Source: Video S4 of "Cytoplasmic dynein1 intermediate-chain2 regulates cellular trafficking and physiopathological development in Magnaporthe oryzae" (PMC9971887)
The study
The authors examine cytoplasmic dynein 1 intermediate chain 2 (MoDync1I2) in Magnaporthe oryzae, a fungus that infects rice and barley. Dynein is a motor protein that moves along microtubules. They delete, overexpress and GFP-tag the gene, and look at growth, spore formation, infection and the inside of the cells.

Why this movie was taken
It is part of a set following the tagged protein in vegetative hyphae, conidia (asexual spores) and during appressorium formation. This one shows a conidium of a strain made by putting MoDync1I2-GFP into the wild-type strain Guy11. Green is MoDync1I2-GFP; no other marker is shown. Single panel, GFP channel only (a companion video shows the merged view). 23 frames; the printed clock runs from 0.174 s to 5 min 59 s, so about 16 s apart if evenly spaced. Scale bar 10 µm.

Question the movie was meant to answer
Where is MoDync1I2-GFP in the conidium, and does its distribution change over time?

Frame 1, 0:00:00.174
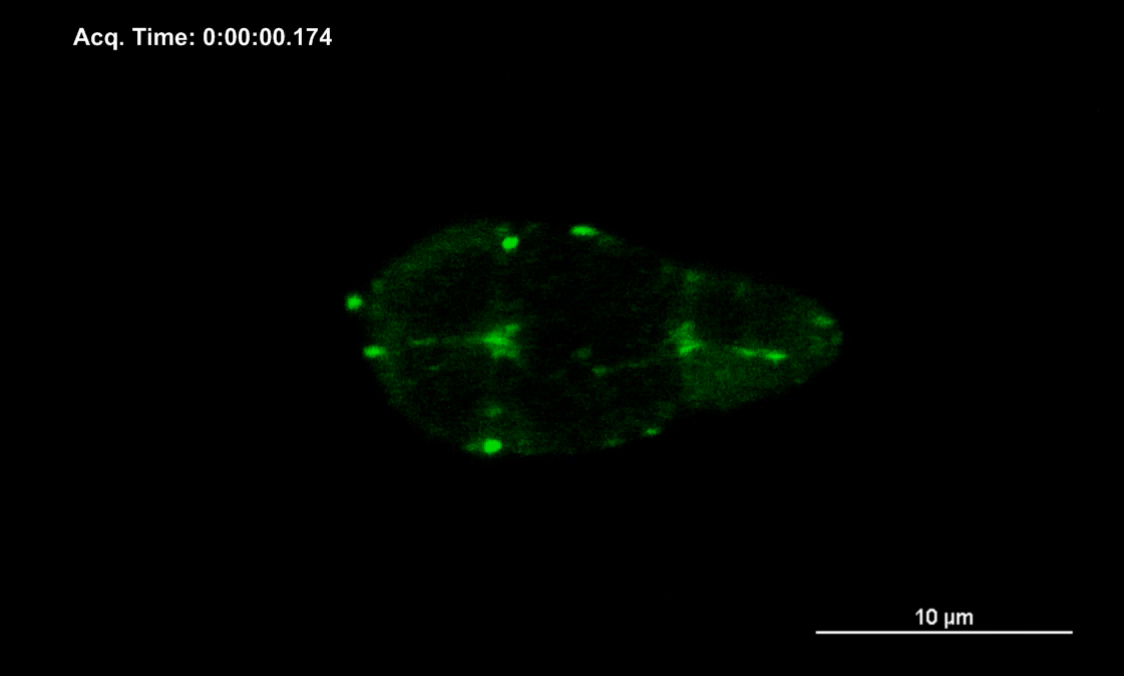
This is a three-celled conidium of *Magnaporthe oryzae*, divided by two septa. The companion view in transmitted light shows the remnant of the stalk on the broad end, so that is the basal cell and the tapered end is the apical cell. Each compartment normally holds one nucleus, and microtubules organise its transport. Cytoplasmic dynein 1 walks toward microtubule minus ends, carrying endosomes and helping to position nuclei. Its intermediate chain sits in the motor's tail and couples the heavy chains to dynactin and cargo. In *Aspergillus* and *Ustilago*, kinesin-1 helps dynein gather at plus ends before it moves back (PMC7649786). Septal pores organise microtubules in *Aspergillus nidulans*, although this has not been recognised in *Neurospora* (PMC10823093).

MoDync1I2-GFP is already unevenly distributed. It concentrates midway across both septa, perhaps around the septal pores. The apical pool is centred on its septum, while the basal pool lies mostly on the basal-cell side. Thin tracks extend along the spore's long axis into adjoining compartments and suggest microtubule-bound protein, though no tubulin marker confirms it. Compact spots lie along the cell periphery, including where the basal septum meets the side wall and beside the attachment scar. They could be plus-end pools, cortically anchored motors or aggregates, since the tagged copy was added to the wild type. A weak cytosolic pool fills the rest, strongest in the apical cell. The movie now tests which pools are stable and which move.

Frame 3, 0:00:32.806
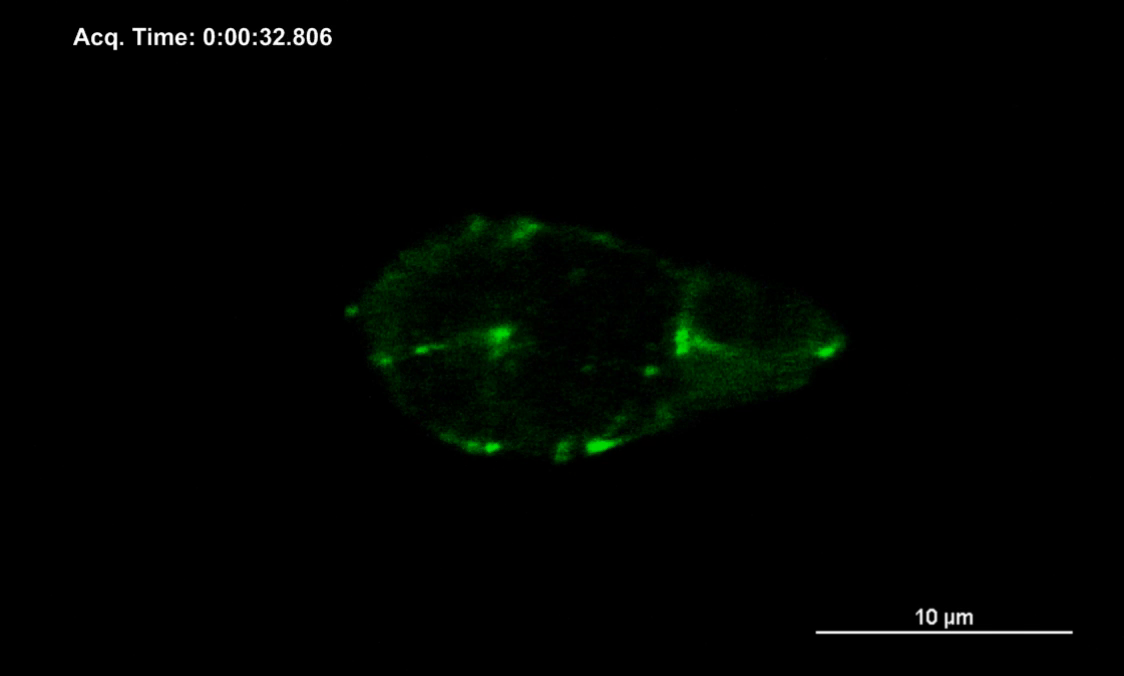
MoDync1I2-GFP now separates into a persistent pool at the septa and a faster-changing pool at the cortex. Both mid-septal accumulations remain through 33 s, though their outlines shift, as expected if the septal centre is a standing site where dynein is held or continually exchanged, perhaps around microtubule-organising material.

The cortical spots are remodelled within one or two 16 s intervals. Several bright ones fade, while by 33 s a strong wedge has formed along the middle cell's side wall and a spot at the apical tip. The bright streak in the apical cell is gone by 16 s, so the tip spot may be its protein delivered outward, but this sampling cannot link them. This turnover weakens the aggregate explanation and fits dynein loading onto and leaving dynamic microtubule ends, although spots could also leave the focal plane. Sites near the basal pole and beside the basal septum stay occupied, and the basal track persists with its brightest segment shifting. This suggests repeated use of the same route.

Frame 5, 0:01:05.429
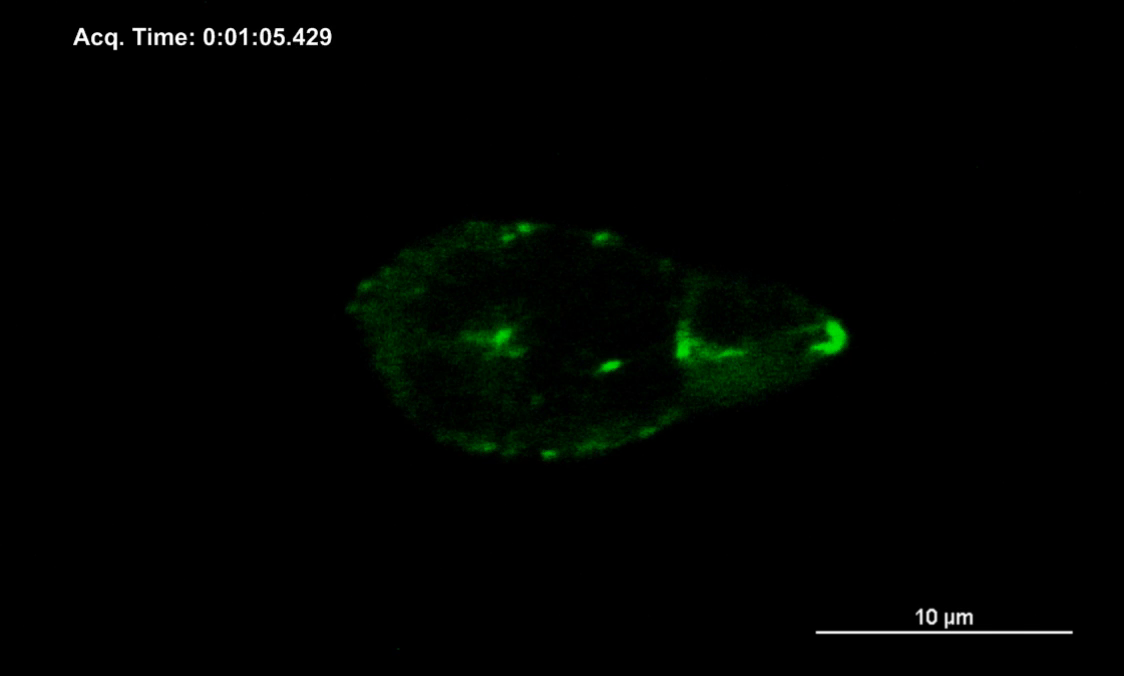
MoDync1I2-GFP builds up at the apical tip, growing from a small spot at 33 s to a compact one at 49 s and a bright crescent by 65 s, with two short prongs pointing back into the cell. At 49 s a patchy track nearly links the apical septum to the tip, so protein is probably delivered along microtubules and collects where several plus ends converge. Local capture from the cytosol is also possible. The tip often forms the germ tube, but no outgrowth is visible.

In the middle cell, the side-wall wedge reappears about 1.5 µm closer to the apical septum at 49 s and is gone by 65 s. If it is one structure, about 0.1 µm/s suits a growing microtubule end better than a dynein run, typically 1 µm/s or more. A bright internal rod at 65 s cannot be traced to a source.

Both septal pools persist, but the long basal track is lost by 49 s, leaving only a short stub at 65 s, so that route is less stable than I suggested.

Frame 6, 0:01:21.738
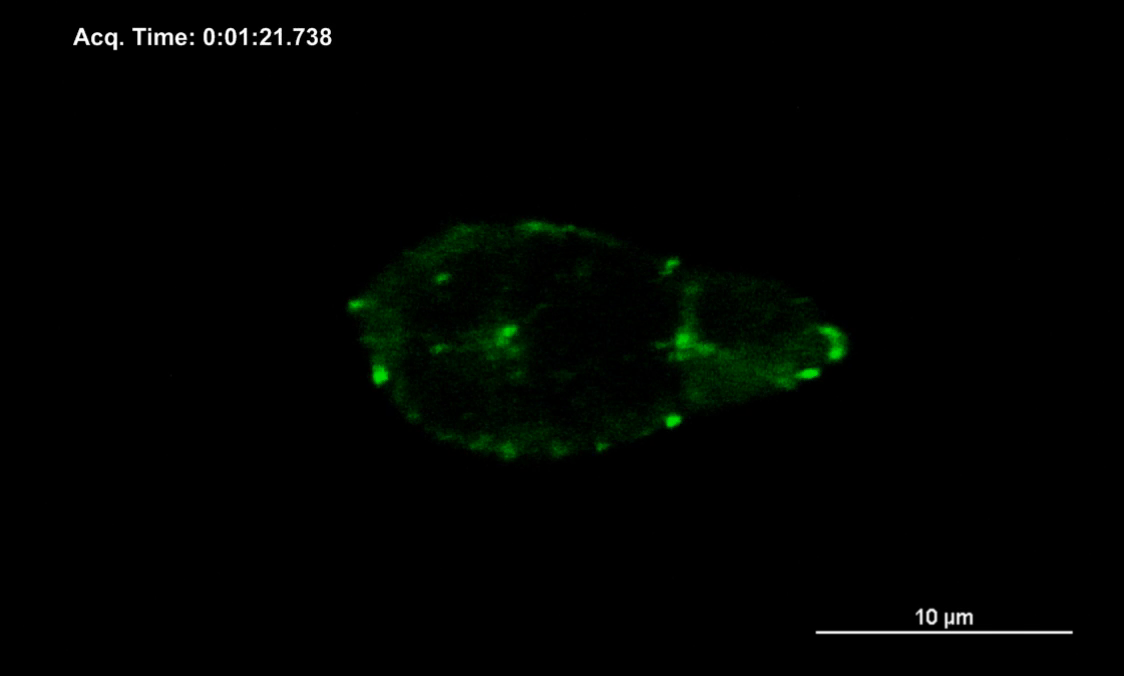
MoDync1I2-GFP keeps its apical pool while redistributing at its edges. The tip crescent persists but is thinner and has lost its backward prongs, and a separate bright rod, about 0.8 µm long, now lies on the flank just behind it. Dynein could be leaving the tip along a microtubule toward its minus end, or the rod could mark another microtubule end arriving; one 16 s step cannot tell these apart.

In the middle cell, the internal rod is gone, while bright spots appear at opposite side walls beside the apical septum, where signal was faint before. These corners may capture microtubule ends, or the spots may be a cortical ring cut in cross-section. The apical septal pool now sends short processes into both neighbouring cells, strengthening the idea that microtubules radiate from it.

Two spots brighten at the basal pole, and a patchy track again extends about 2.5 µm from the basal septum, so that route may be intermittently reoccupied rather than lost.

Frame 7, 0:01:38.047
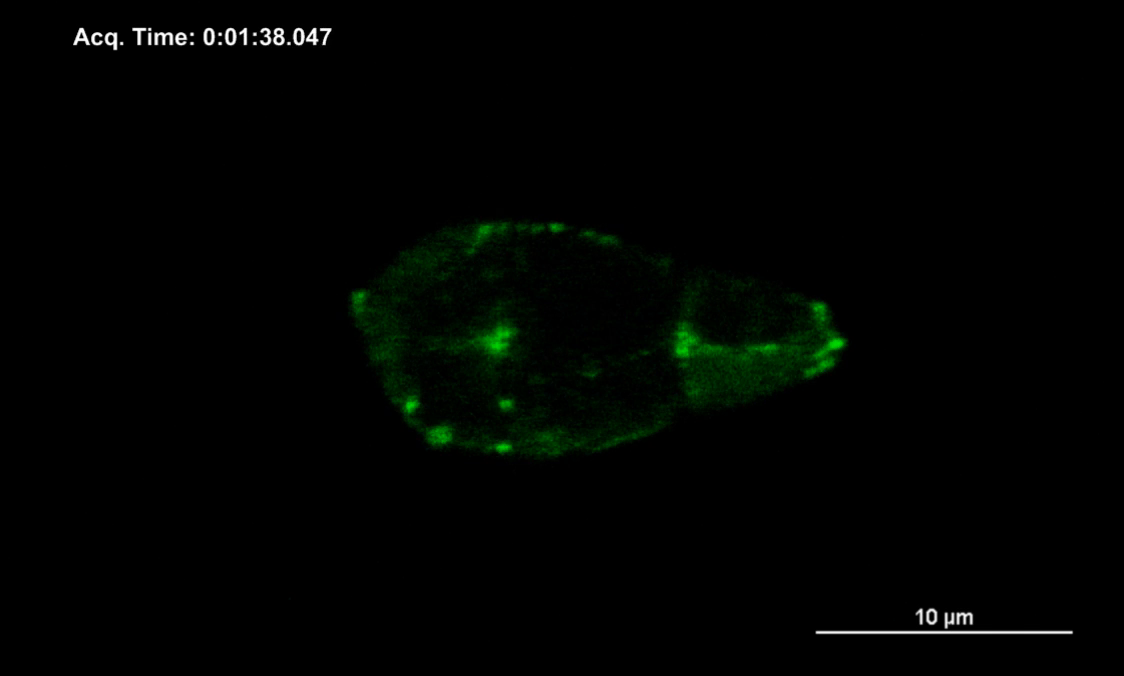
MoDync1I2-GFP now marks a nearly straight track running about 3.5 µm from the apical septal pool, just over halfway to the tip. It follows the edge of a dark, protein-poor region about 4 µm long, probably a vacuole, that confines microtubules to the remaining cytoplasm. This is the clearest sign so far of a septum-to-tip route, though transport direction is unresolved. A much fainter line also reaches from the apical septal pool into the middle cell. At the tip, the crescent has split into an apical spot and patches along both flanks, as expected if several microtubule ends separately hold dynein. The former flank rod is replaced by segments slightly nearer the tip, giving no support to rearward departure.

Both bright corner spots beside the apical septum are gone, which argues against a stable cortical ring. One side wall of the middle cell is now beaded, and the other carries a thin line toward the lost spot, possibly a cortical microtubule. Basal-pole spots have also changed position, and new ones lie roughly in line with the basal septum, while both septal pools persist.

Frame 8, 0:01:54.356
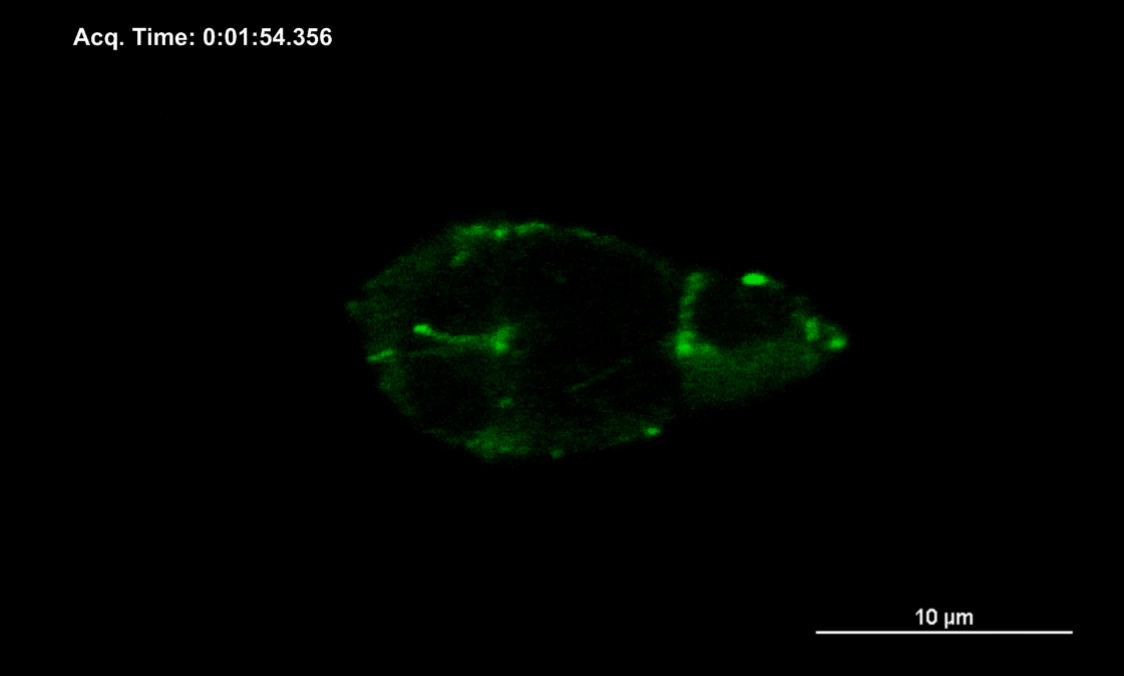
MoDync1I2-GFP now labels two tracks diverging from the basal septal pool into the basal cell. One curves about 3 µm and ends in a bright, comet-like head; a fainter one points toward a short streak near the basal pole. A bright far end on a septum-rooted track is what dynein gathered at a microtubule plus end would look like, with the minus end at or near the septum. This is the best hint so far of septal microtubule organisation, but one still frame does not show which way the head travels. In a hypha of the same strain, filmed every 10 s, comets run toward the tip and also into a septal pool from both sides, so this septum could equally be receiving microtubule ends. A dynein-bearing cargo could also look similar.

In the apical cell, the septum-to-tip track has shrunk to a stub, so that microtubule shortened, lost dynein or left focus. Protein now lines half of the apical septum out to the side wall, perhaps along a microtubule or in cytoplasm pressed against it by the dark compartment. An intense new spot sits on the nearby flank, while the tip keeps a smaller pool. The large cortical spots near the basal pole have gone, so they too were temporary.

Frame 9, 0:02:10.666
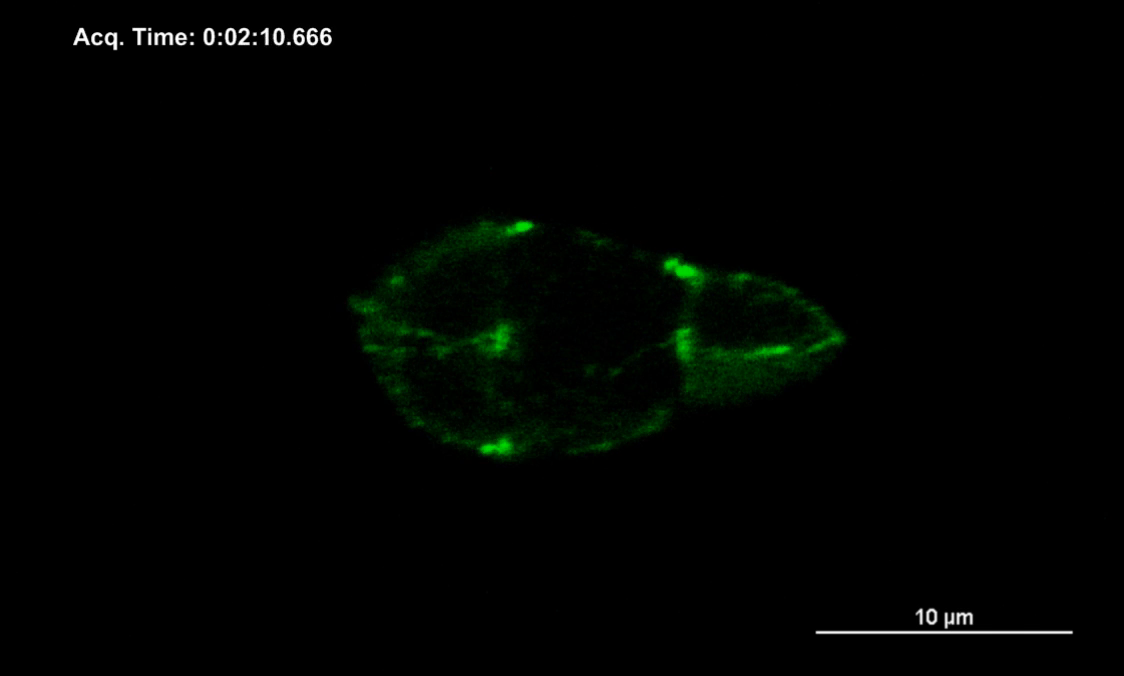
MoDync1I2-GFP now links the apical septum to the tip almost continuously. A track of about 6 µm follows the edge of the dark compartment, with a bright rod about 2 µm long in its middle third and little pooled at the tip. The septum-to-tip route is therefore reused after fading to a stub at 1:54. The rod could be a plus-end pool, a dynein-bearing cargo or overlapping microtubules.

In the middle cell, the faint line that was isolated at 1:54 is replaced by one joined to the apical septal pool and ending in weak spots. Tracks thus enter both neighbouring cells, again consistent with septal microtubule organisation, though microtubules ending at the septum would look the same.

At the cortex, the apical flank spot is gone, while a bright pair occupies the nearby septum–wall corner and other spots lie at or near both ends of the basal septum. Corners are probably favoured capture sites, occupied intermittently. In the basal cell, the comet-like head is lost and the tracks are patchier, but both mid-septal pools persist.

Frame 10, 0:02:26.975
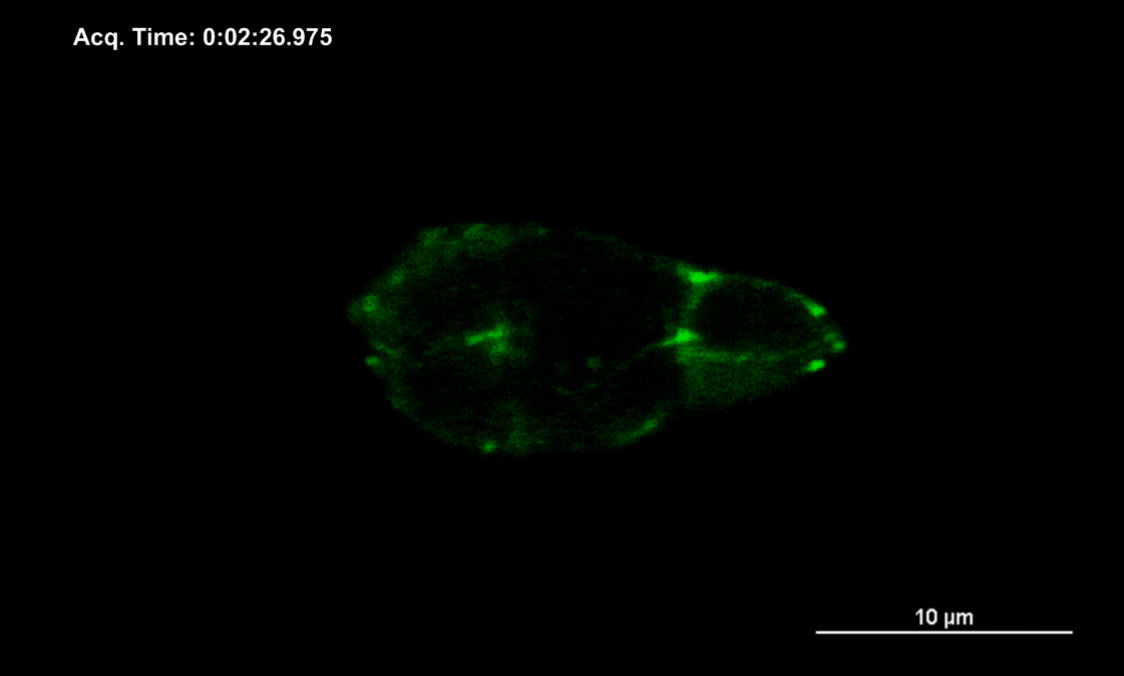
MoDync1I2-GFP shifts from the apical cell's long track to its far end. The track's bright rod is gone and the track has dimmed, while three spots now sit at the tip and on both flanks just behind it. Outward delivery or growing microtubule ends carrying dynein to the cortex would explain this. The rod's far end lay only about 1.2 µm from one flank spot, but the opposite spot needs another source, so several microtubules probably end here.

At the apical septum, the corner pair has become one three-armed spot, and a stronger band joins it to the mid-septal pool. With the fainter track, this band outlines the dark compartment, so some of the "track" signal may be cytoplasm squeezed around a vacuole or nucleus.

The middle-cell line keeps its course, with a brighter root, making it a longer-lived route. At the basal septum, one corner spot is lost and the other shrinks, while a short, bright rod extends from the central pool into the basal cell, again consistent with a microtubule rooted there.

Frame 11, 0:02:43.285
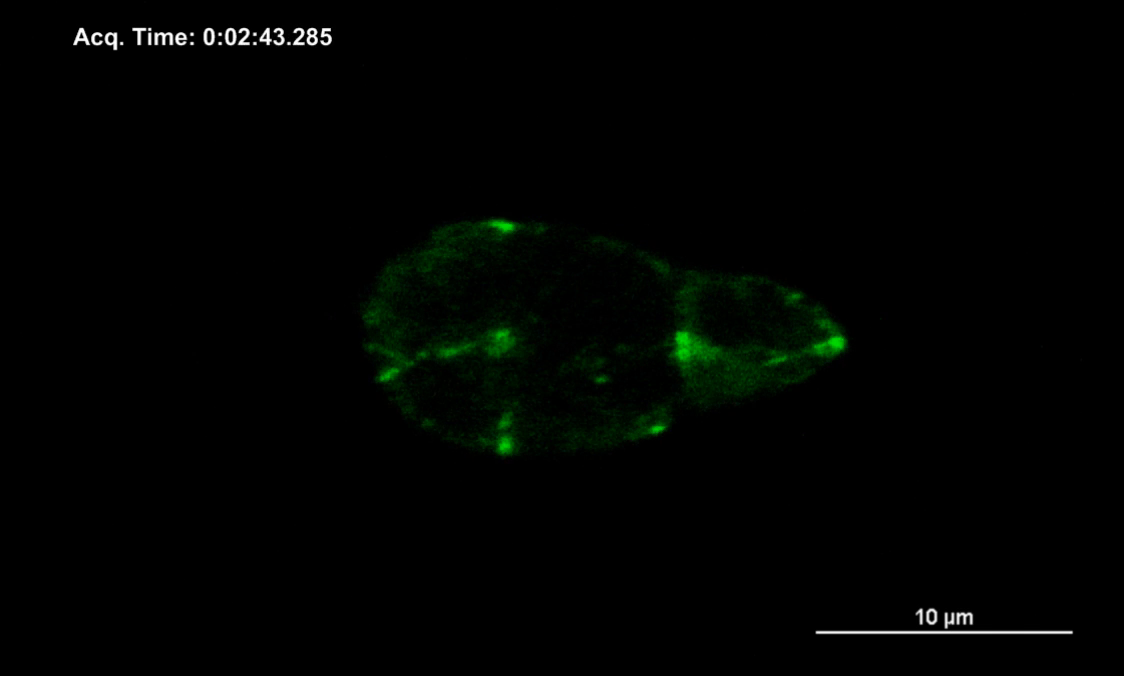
MoDync1I2-GFP now marks a route from the basal septum to the basal pole. The short septal rod is replaced by a beaded track of about 4.6 µm, ending in a bright spot at the cortex. If this is the same microtubule, its far end advanced about 3 µm in 16 s. That rate of roughly 0.2 µm/s suits plus-end growth with dynein at the tip, although protein loading onto an existing microtubule would look similar.

In the apical cell, the flank spots fade or disappear as one strong pool forms at the tip, with a short streak lying in line behind it. This streak could be cargo or a microtubule segment moving either way. The apical septal pool broadens, while its bright corner spot is lost and the middle-cell line nearly vanishes, so that route was less durable than I suggested. Spots reappear at both ends of the basal septum, supporting repeated capture at septum–wall corners.

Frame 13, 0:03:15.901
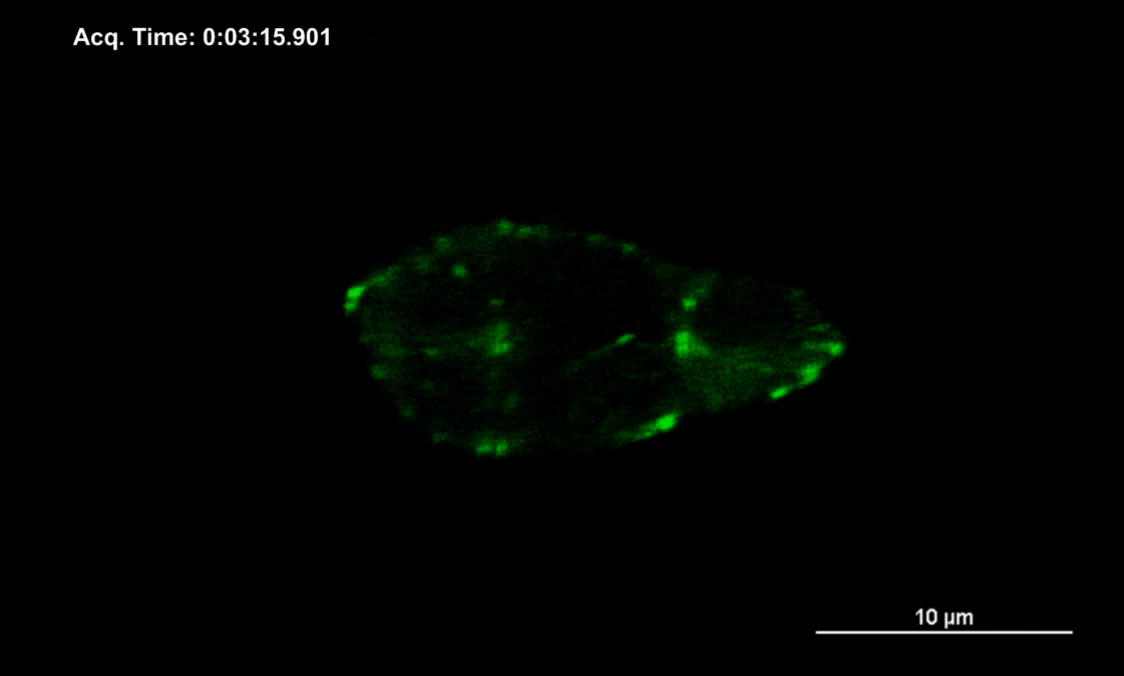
MoDync1I2-GFP now also marks structures in the middle cell whose bright ends face the apical septum. The side-wall spot near that septum persists through all 33 s, brightening into a wedge with a tail along the wall, perhaps a microtubule end held at the corner. By 3:16, an internal comet has its head about 2 µm from the septal pool and its tail reaching back into the cell. If the heads are plus ends, some microtubules grow toward the apical septum, so not all tracks are rooted at the nearest septum. Comets in hyphae of the same strain do run into a septum. A dynein-bearing cargo remains possible.

At 2:59, three bright spots gather around one septum–wall corner on the basal side, and a faint curved track runs about 3 µm from there into the middle cell. By 3:16 only two spots remain at the corner and the track is gone.

In the basal cell, the septum-to-pole track and its end spot fade by 3:16, as after microtubule shortening or dynein release, while a site beside the attachment scar becomes a bright pair. A smaller spot also appears inside the cell. In the apical cell, a beaded septum-to-tip track appears at 2:59, then gives way to diffuse signal and spots along one flank. Both septal pools endure.

